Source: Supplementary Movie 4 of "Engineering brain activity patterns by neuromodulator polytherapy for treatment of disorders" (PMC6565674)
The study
The authors image neuronal activity across the brain of zebrafish larvae with a high-speed light-sheet microscope, and use it to compare drugs in a model of Dravet syndrome, a genetic epilepsy. The model carries the scn1lab s552 mutation in a voltage-gated sodium channel gene.

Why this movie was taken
It is the second of two examples from homozygous scn1lab s552 mutants; two other movies show sibling controls. No drug is mentioned. Larvae are imaged at 5 days post-fertilisation, held in agarose without anaesthetic or paralysis. Neurons express the calcium sensor GCaMP5G (elavl3 promoter). One panel shows a single z-plane: GCaMP fluorescence in grey, with a red-to-yellow overlay that probably marks supervoxels (about one cell body each) with a significant fluorescence change (ΔF/F), as in the paper's matching figure. The colour bar has no numbers. The movie begins at the light stimulus: two 500 ms white pulses separated by 1 s. No clock or scale bar is shown; the movie's frame interval is not stated.

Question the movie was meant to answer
How does neuronal calcium activity in this plane of the mutant brain behave after the light stimulus, where and when?

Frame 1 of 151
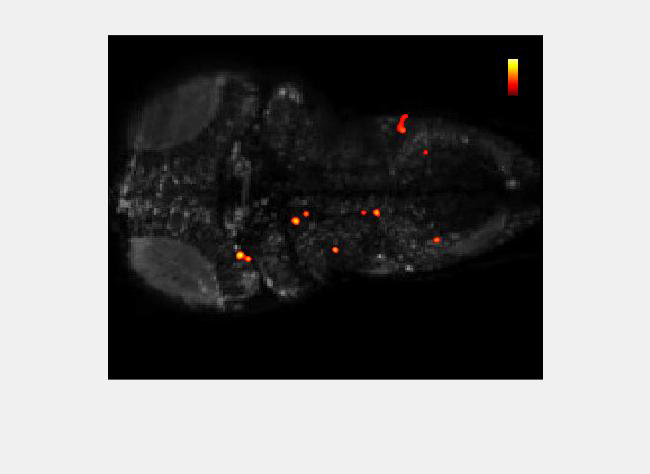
This is the brain of a living, unparalysed zebrafish larva, probably with the midbrain's optic tectum at the wide end, the cerebellum behind it, and the hindbrain tapering toward the spinal cord. The smooth lateral ovals look like tectal neuropil, where retinal axons contact tectal dendrites; the speckled tissue is packed with cell bodies. Normally, a light flash excites retinal output neurons, and the tectum and other visual centres pass the signal to hindbrain circuits that can drive movement. Firing opens calcium channels, and calcium binding brightens GCaMP5G, a slower and indirect report of spikes.

This mutant lacks normal scn1lab sodium channel function. In mammalian Dravet models, loss of the related Nav1.1 weakens inhibitory interneurons most, so the flashes probe whether the mutant network keeps its response contained.

At stimulus onset, activity is sparse: about ten small sites cross threshold, scattered from the tectum–cerebellum border through the hindbrain, while the tectal neuropil carries none. Most lie on one side, though the opposite side is dimmer, so detection may be uneven. An elongated site at the hindbrain's opposite lateral edge may be several adjoining cells or slight movement. With calcium signals lagging spikes, these are probably spontaneous, but one frame cannot exclude early responses.

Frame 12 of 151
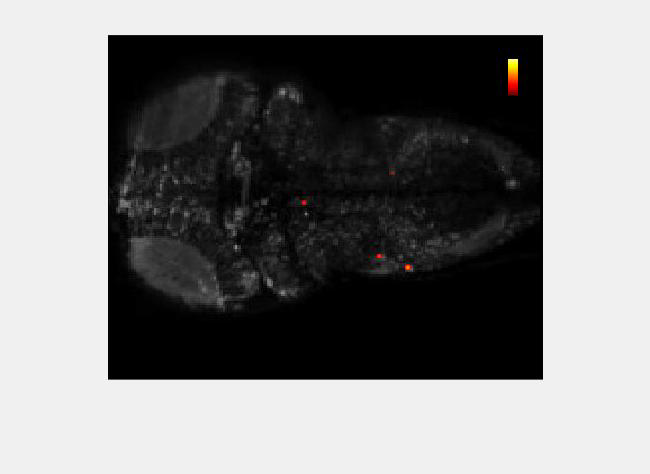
The mutant brain fires in small, brief local groups, and one of them is in the tectum. At frame 11 a patch inside one tectal neuropil, with a few neighbouring tectal cells, rises from nothing to the middle of the ΔF/F scale, and it is gone one frame later. A local retinal input or a tectal assembly could do this; one brief event cannot say which. The pair of sites at the tectum–cerebellum border, active since stimulus onset, persists as one cell until frame 11, which fits ongoing firing better than a light response.

A handful of cells on both sides of the midline, near the cerebellum–hindbrain border, become active within a few frames of one another and peak together. A cluster at the hindbrain's lateral edge activates, stops, then returns more strongly. Such grouping suggests shared input or local coupling, perhaps to the flashes or to a movement command, but one trial cannot separate these from spontaneous bursts.

At frame 12 nearly all groups, strong and weak, fall to a few faint sites together. Calcium clearance should not be so uniform, so a common threshold or display change probably adds to this decline.

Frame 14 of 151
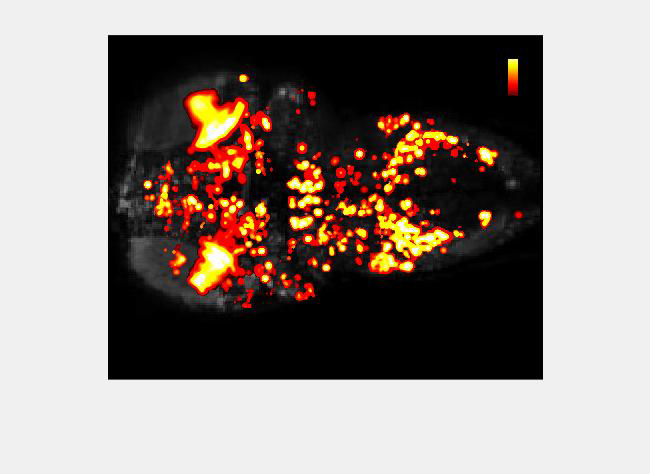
The mutant brain abruptly switches from a few isolated active cells to near-synchronous firing across midbrain and hindbrain. One frame earlier only two sites remain, the stronger near the midline at the cerebellum–hindbrain border. Then about 120 separate sites rise together, many near the top of the ΔF/F scale: the caudal parts of both tectal neuropils, nearby tectal cells, clusters straddling the anterior hindbrain midline and both lateral hindbrain bands. They light up within one frame, so neither origin nor direction can be read.

Strong bilateral neuropil activity fits retinal input reaching the tectum and driving hindbrain premotor circuits; weakened inhibition might widen that recruitment. A sibling control larva (Supplementary Movie 6) responds at nearly the same frame (15–16), which favours a light-triggered onset, but its strong tectal response is on one side and fewer separate sites join. The frame interval is unstated, so a spontaneous seizure-like discharge or a swim attempt remains possible. In paralysed Scn1lab-depleted larvae, massive synchronous tectal calcium events accompany ictal-like bursts [PMC6829503], so such events do not need movement. Movement may still add some sites here.

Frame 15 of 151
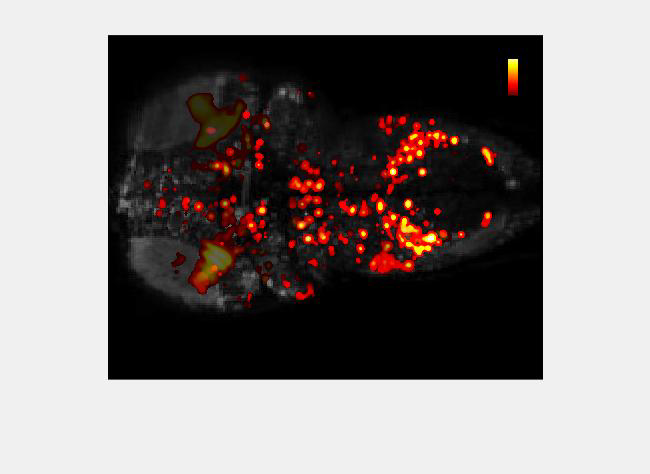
The synchronous burst is already weakening, most visibly in the tectum, while its membership holds. The number of separate active sites hardly changes and no new region is recruited, but the active area falls by half. Both tectal neuropils keep patches within the outlines of one frame earlier, now faint because the overlay has become semi-transparent. One patch is much fainter than the other, so the tectum has probably lost activity, though the size of the fall cannot be read. Many hindbrain cells, at the anterior midline and especially in the lateral bands, stay above threshold at lower ΔF/F, with a few still near the top of the scale.

A brief retinal volley that ends while hindbrain neurons keep firing would fit this. Equally, thin neuropil processes often clear calcium faster than cell bodies, so the lag need not mean prolonged spiking. One frame of decline cannot show whether the discharge limits itself, as some surviving inhibition or spike fatigue would make it do.

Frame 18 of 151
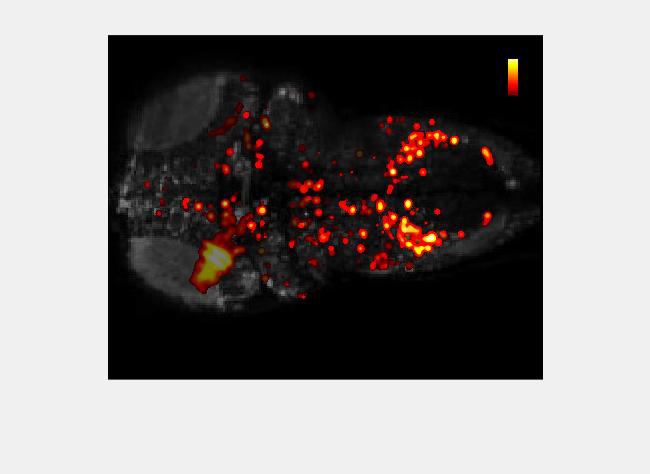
The mutant brain holds its hindbrain discharge while tectal activity becomes lopsided. Both neuropils are more strongly active one frame after the apparent drop. One then collapses to a weak strip at its caudal border. The other shrinks to a small core and recovers to a large patch near the top of the ΔF/F scale, back within nearly the same outline, so the earlier fall in the tectum was not a steady decline. Repeated volleys into one tectum could do this. Because the patches are semi-transparent and return to almost fixed outlines, fluctuation in how the overlay was drawn is as likely.

In the hindbrain, the lateral bands persist with nearly the same active cells. Cells along the anterior midline and at the cerebellum's lateral edge fade or drop out, with no clear recruitment of new regions. Slow GCaMP5G decay probably accounts for part of this persistence, though continued firing could sustain the strongest cells. The one-sided tectal response could reflect unequal retinal input, unequal inhibition or a slight tilt of the imaging plane.

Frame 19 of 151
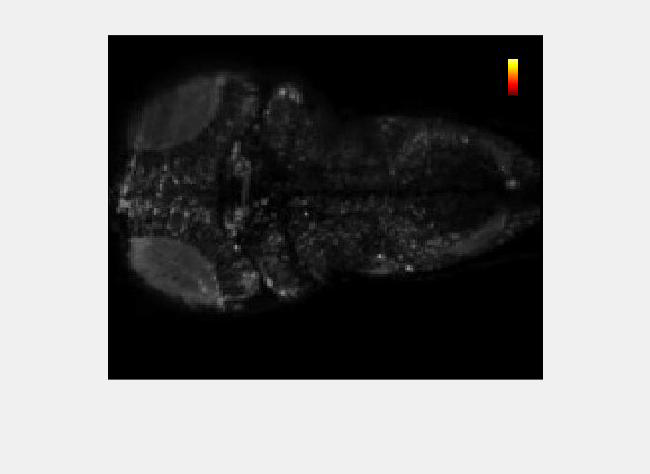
The detected discharge vanishes everywhere at once: tectum, anterior hindbrain midline and lateral hindbrain bands all go from active to no clear suprathreshold site within one frame. Strong common inhibition or spike fatigue could silence a network together, but neurons at different ΔF/F levels should lose calcium at different times, the strongest lateral hindbrain cells last. Such uniform loss, down to the cells near the top of the scale, is therefore hard to explain by GCaMP5G decay alone, although the unknown frame interval leaves it possible.

A missing overlay, or a frame rejected by the analysis because the larva moved, is more likely. The grey anatomy cannot settle this: it is one static image that stays identical through the movie, so it would not show a displacement. The tectal patches vanish with everything else, so this frame says nothing about whether the one-sided tectal response was real. Whether the mutant's discharge has ended depends on whether the same cells reappear.

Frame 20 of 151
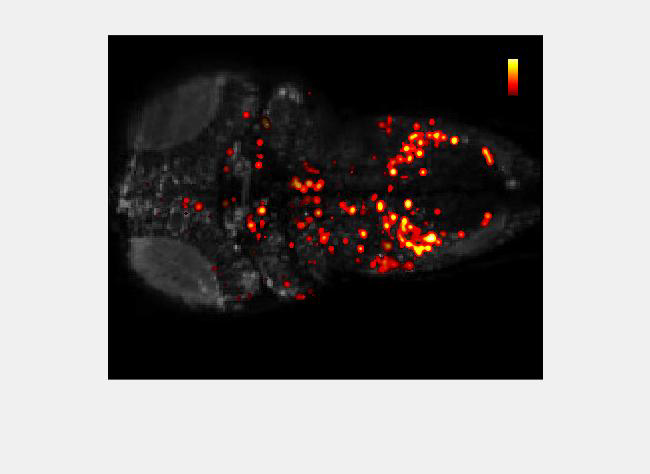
The mutant hindbrain is active again, in the same regions as before the blank frame: both curved lateral bands, clusters along the anterior midline and scattered cells between them. Many lateral cells are near the top of the ΔF/F scale. A fresh synchronous volley could re-excite this network, but such a full return within one frame fits better with calcium that stayed high while the overlay dropped out, so the previous frame probably did not show real silence.

Both tectal neuropils, in contrast, stay below threshold, and only a few cells between and behind them are active. The discharge has therefore become mainly a hindbrain one, as expected if brief visual drive to the tectum ended while hindbrain circuits kept firing, perhaps through recurrent excitation or weakened inhibition. Slow GCaMP5G decay in cell bodies could also sustain the signal. The bands' bilateral layout suggests shared premotor recruitment, but no movement is measured here to confirm it.

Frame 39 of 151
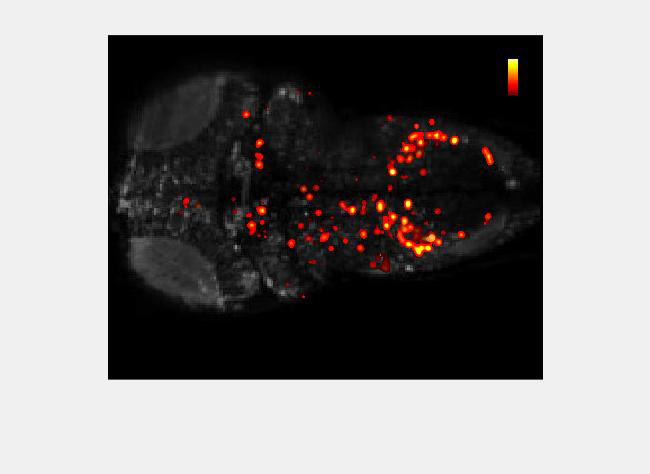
The mutant's discharge is receding into a smaller hindbrain core, with no clear recruitment of new regions. The anterior hindbrain midline cluster thins to a few weaker sites, and cells along the outer lateral hindbrain and cerebellar edges dim or drop out. Both curved lateral bands keep largely the same cells, many still near the top of the ΔF/F scale. Brief dips and recoveries affect many regions together, so they probably reflect imaging or overlay fluctuations rather than fresh volleys.

GCaMP5G decay could explain a gradual fade, but some anterior midline cells began about as strong as band cells that outlast them. The bands therefore probably keep firing longer or clear calcium more slowly, although a saturated scale could hide larger initial peaks. Recurrent excitation with weakened inhibition could sustain such firing.

The tectal neuropils are nearly silent; only a faint patch at the caudal edge of one appears for two frames (25–26), so ongoing tectal drive is not evident in this plane. The discharge has thus ended in the tectum, but not yet in the hindbrain.

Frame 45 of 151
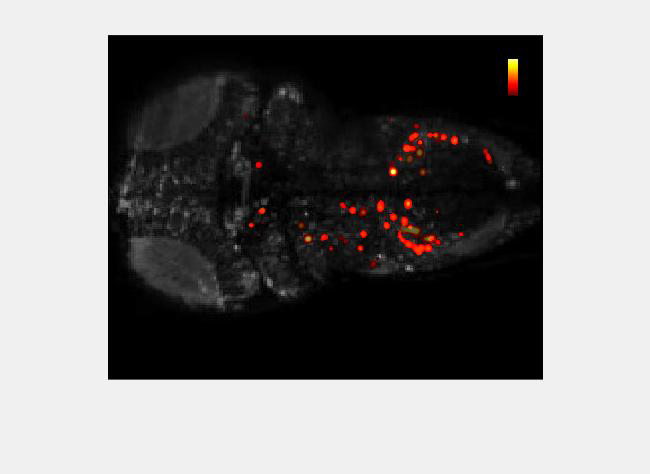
The mutant's hindbrain discharge is now winding down in its most persistent part, the two curved lateral bands. Largely the same cells stay above threshold, but most slide from near the top of the ΔF/F scale to its middle, on both sides over the same few frames. Such a graded, shared decline is what GCaMP5G decay would produce once common drive weakens, so the sustained firing I suggested for the bands is probably fading too.

Some neurons depart from this trend. A site in one band stays near the top for several frames before falling, while a cell at the inner end of the opposite band dims and then brightens again, suggesting renewed firing in individual cells. A few cells near the anterior hindbrain midline form a weak group and drop out within a few frames, without igniting their neighbours.

Cells at the tectum–cerebellum border and outer hindbrain edge mostly fall below threshold, and the tectal neuropil stays silent. Inhibition or spike fatigue therefore probably still contains the network.

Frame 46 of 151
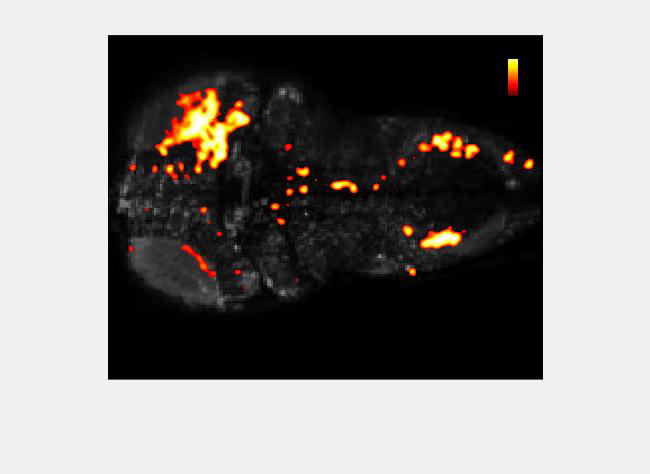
The mutant brain now shows a second widespread discharge, strongly one-sided in the midbrain. The caudal and medial part of one tectal neuropil and neighbouring tectal cells are near the top of the ΔF/F scale, while the opposite neuropil shows only a weak strip along its inner border. Anterior hindbrain cells near the midline, an elongated pair farther back and parts of both lateral bands are also strongly active. Drive from one tectum into hindbrain premotor circuits could produce this, possibly after a flash or with a swim attempt. A sibling control (Supplementary Movie 6) shows a similar one-sided tectal discharge with lateral hindbrain bands, so the pattern need not depend on the mutation.

The onset itself cannot be trusted. Nearly the whole active set is replaced within one frame, which calcium clearance should not allow, and the overlay changes from semi-transparent spots with recurring outlines to opaque patches. A cut between recordings, or a change in processing or threshold, is therefore at least as likely as a sudden start. For the same reason, the apparent caudal shift of the lateral bands is not firm evidence of a new ensemble. Movement could still contribute to the border strip, because the static grey anatomy would not show it.

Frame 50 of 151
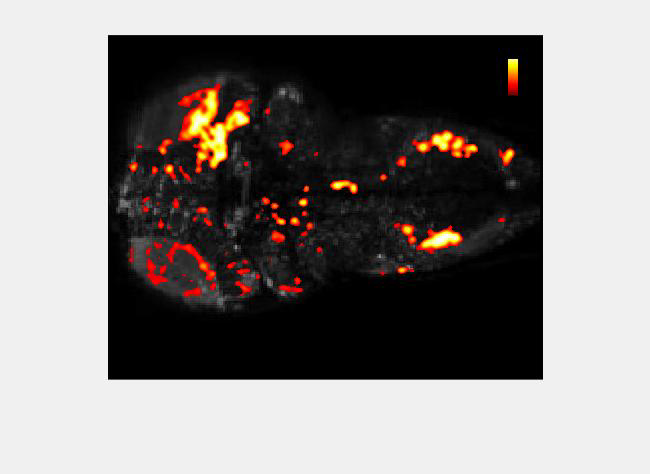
The second discharge persists and now recruits the quieter side of the brain in steps, at low ΔF/F. The strongly active tectum stays near the top of the scale, with slight loss at its rostral edge, while both lateral hindbrain bands largely keep their sites. Opposite, cells at the caudal tectal border and the cerebellum's lateral edge activate first, then more cells between the tectal lobes and near the anterior hindbrain midline. The opposite neuropil's inner strip weakens and breaks up before weak patches spread through it in the latest frame.

Commissural or recurrent excitation, poorly contained by weakened inhibition, could recruit these cells. Because broad neuropil activity comes last, a fresh retinal volley is a less likely trigger here, although weak early input could sit below threshold.

The pattern's persistence argues against a momentary twitch, but a lasting tissue shift remains possible, especially for rim-like signals. My "strongly one-sided" description now holds for strength rather than extent.

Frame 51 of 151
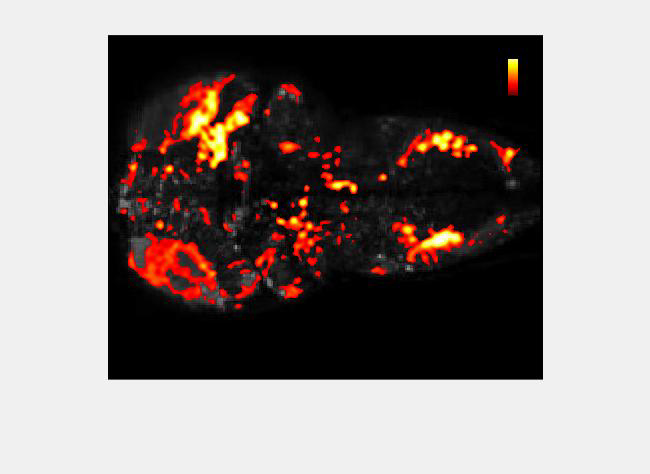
The second discharge is becoming bilateral and brain-wide, with the quieter side catching up in extent but not in strength. The scattered patches in the weaker tectal neuropil merge within one frame to cover most of it, mostly at low ΔF/F, leaving small silent islands. Meanwhile, anterior hindbrain cells near the midline strengthen and gain neighbours on both sides, and sites at the cerebellum's lateral edges enlarge.

Recurrent or commissural excitation outrunning weakened inhibition could produce this. The stronger tectum gains only weak margins around an unchanged core, as if that core had plateaued or saturated the scale. Growth around already active sites fits recruitment of neighbours, but also slowly rising calcium in cells that began firing earlier and only now cross threshold.

Neuropil and hindbrain now fill together, so my earlier argument from neuropil activating last carries less weight against visual drive. A brain-wide brightness shift or tissue movement could add to the weak, rim-like signals, though it less easily explains the discrete midline cells.

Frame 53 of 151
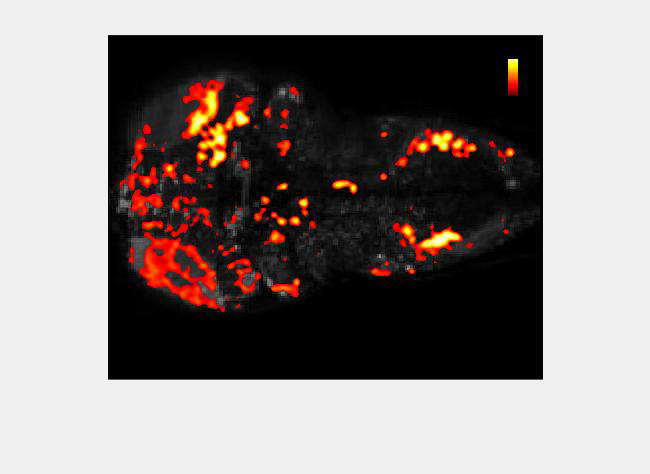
The second discharge is being redistributed rather than spreading further: the anterior hindbrain sheds its weakest recruits over two frames, while cells between the rostral parts of the tectal lobes gain and merge into patches at low ΔF/F. My "brain-wide" description therefore caught a brief peak of hindbrain recruitment.

What survives around the anterior hindbrain midline is a set of discrete, stronger cells, at least two of which brighten as their neighbours drop out. That mix fits selective drive to a core ensemble, with remaining inhibition probably pushing weakly driven neighbours back under threshold; those cells had risen little, so a small calcium loss would suffice. The opposite trends in midbrain and hindbrain argue against a uniform brightness shift, although a slight tilt of the brain could produce them.

The stronger tectum loses weak margins and its medial core thins, but stays near the top of the scale. The opposite neuropil holds its broad, weak activity, and the lateral hindbrain bands trim only at their edges, so the discharge is not ending.

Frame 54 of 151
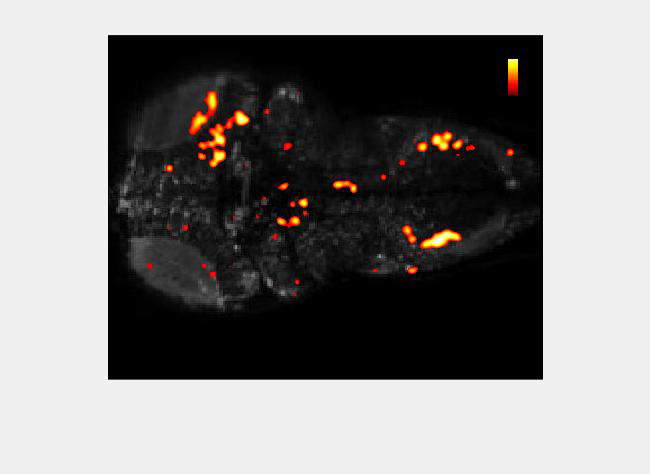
The second discharge contracts within one frame to its strongly active core, as the weak activity around it falls below threshold. The less active tectal neuropil goes from broadly active to three small sites, and nearly all the cells between the rostral tectal lobes drop out. The other tectum keeps its caudal and medial core near the top of the ΔF/F scale, as do the main parts of both lateral hindbrain bands, and the strongest anterior hindbrain midline cells stay active.

Unlike the earlier blank frame, this loss follows strength: weak sites vanish while strong ones only lose their margins. A small drop in ΔF/F shared across the plane would do this. Returning inhibition or the end of weak recurrent drive could produce it, but so could a brightness change or the tissue settling after movement. I therefore trust the bilateral midbrain spread less as evidence of recruited firing; the persistent core is the firmer sign of ongoing activity.

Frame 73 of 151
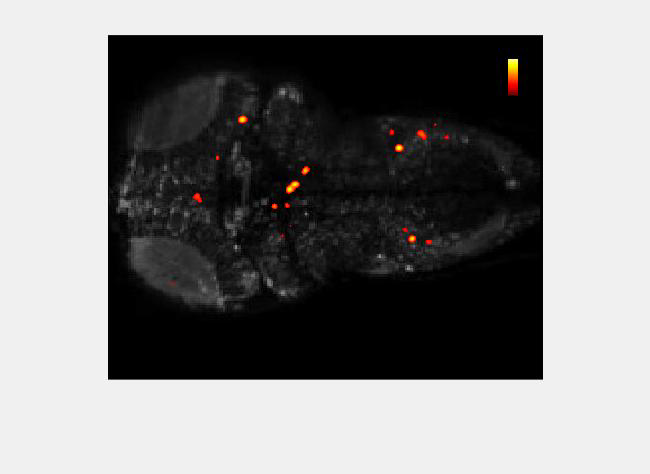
The second discharge dies out piecemeal, and a brief focal event then interrupts the quiet in the previously weaker tectum. The strong tectum's neuropil core collapses first, leaving discrete cells, so I was wrong to count it as part of a persistent core. The lateral hindbrain bands thin more slowly, one outlasting the other, as expected if firing ends and GCaMP5G decays from different peaks. One cell at the tectum–cerebellum border stays near the top of the scale for most of the interval, so it probably keeps firing.

Near the anterior hindbrain midline, a one-sided cluster fades while other cells spanning the midline activate, suggesting fresh drive to a different ensemble.

The opposite neuropil then lights in one patch that grows from frame 68 to 71 and clears by frame 73, strongest at its centre and weaker outward. It covers much of the area of the brief patch at frame 11. That gradient and the repeated location fit local retinal input or a tectal assembly better than a shifted edge. Scattered hindbrain cells join, with brief stronger flares at both lateral edges, but no lasting brain-wide discharge follows, so inhibition probably still contains some events.

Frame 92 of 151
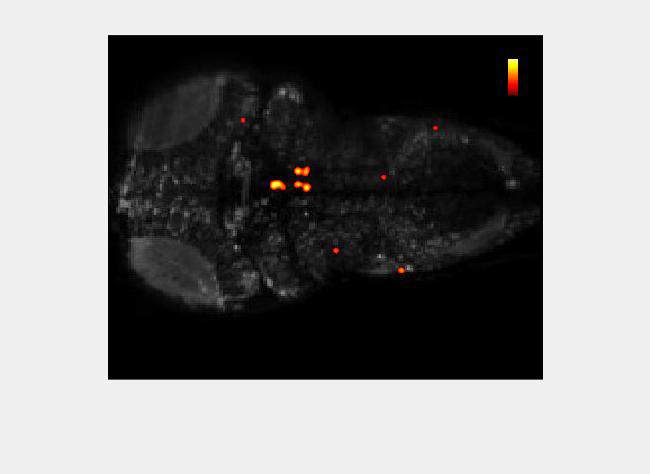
The mutant brain now sustains one small ensemble beside the anterior hindbrain midline while other firing comes in short bursts. The ensemble grows and brightens to near the top of the ΔF/F scale, so leftover GCaMP5G decay cannot explain it; these neurons must be receiving fresh drive. Membership shifts: sites across the midline drop out, and a slightly more rostral site becomes strong as the paired caudal sites dim. Recurrent excitation is probable. In other larvae, anterior hindbrain populations hold one-sided activity that biases turning [PMC4841782], but whether these are such cells is a guess.

Midway, weak sites appear briefly across the midbrain, cerebellum and lateral hindbrain without building into a discharge. The neuropil patch then lights strongly for a third time (frames 84–88), in nearly the same place, and vanishes. This favours a local tectal assembly or its retinal input over movement; in other larvae, tectal assemblies form even without retinal input [PMC6021757]. A lateral hindbrain cluster flares and shrinks next. The tectum–cerebellum border cell fades, so its firing has probably weakened or stopped. Inhibition apparently still confines these events.

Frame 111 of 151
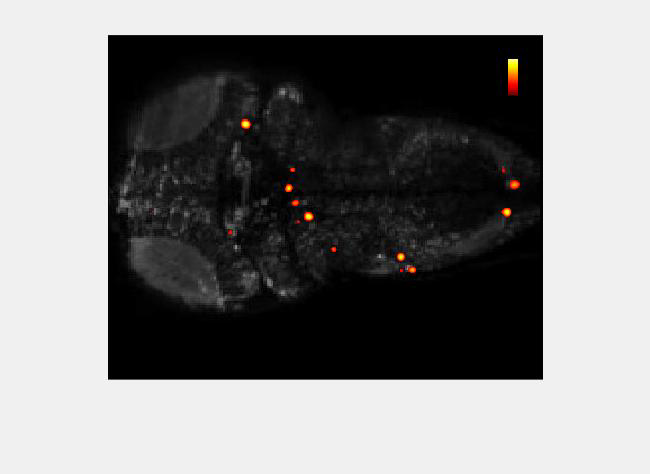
The mutant's anterior hindbrain activity switches sides. The ensemble beside the midline fades to weak remnants, and a group just across the midline rises within a few frames to near the top of the ΔF/F scale, peaks at about frame 101 and shrinks to scattered cells. Weaker sites then reappear on the first side. The sites on the two sides are separate cells, so a small tissue shift is a poor explanation, although the static grey anatomy cannot exclude one.

Such a handover would fit mutual inhibition between the two sides, with fatigue or adaptation in one releasing the other. In other larvae, anterior hindbrain populations alternate in this way and bias turning, with suggestive evidence of mutual inhibition [PMC4841782]; this modestly strengthens my earlier guess, but one switch does not establish a rhythm.

A pair of sites flanking the midline near the spinal cord activates twice while the lateral hindbrain cluster is active. Yet that cluster has its largest flare, near frame 103, without them, so shared premotor drive is doubtful. The border cell brightens again, so its earlier fading was a pause. Both tectal neuropils stay silent except for a few weak sites in one at frame 97, so continuing visual drive is not evident in this plane.

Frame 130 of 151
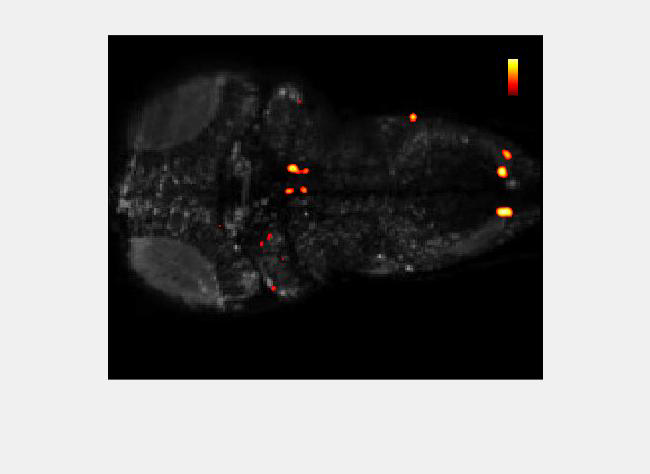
The mutant hindbrain now sustains firing at its caudal end, while the rest of the brain shows only small or brief events. Sites flanking the midline near the spinal cord dip, then stay near the top of the ΔF/F scale, so leftover GCaMP5G decay is unlikely. On one side a slightly more lateral site replaces the innermost one. These sites stay active while the lateral hindbrain cluster is silent, weakening my suggestion of shared drive.

That cluster later flares together with a smaller site at the opposite edge, then drops out as its counterpart weakens. Bilateral premotor drive could do this. A simple sideways shift should not brighten both edges, but vertical movement could, especially where baseline fluorescence is low.

Anterior hindbrain activity becomes confined to one side, nearly stops, then returns there more strongly. This fits renewed one-sided drive, but not yet regular alternation. The tectum–cerebellum border cell falls silent, and no discharge spreads, suggesting these events remain contained.

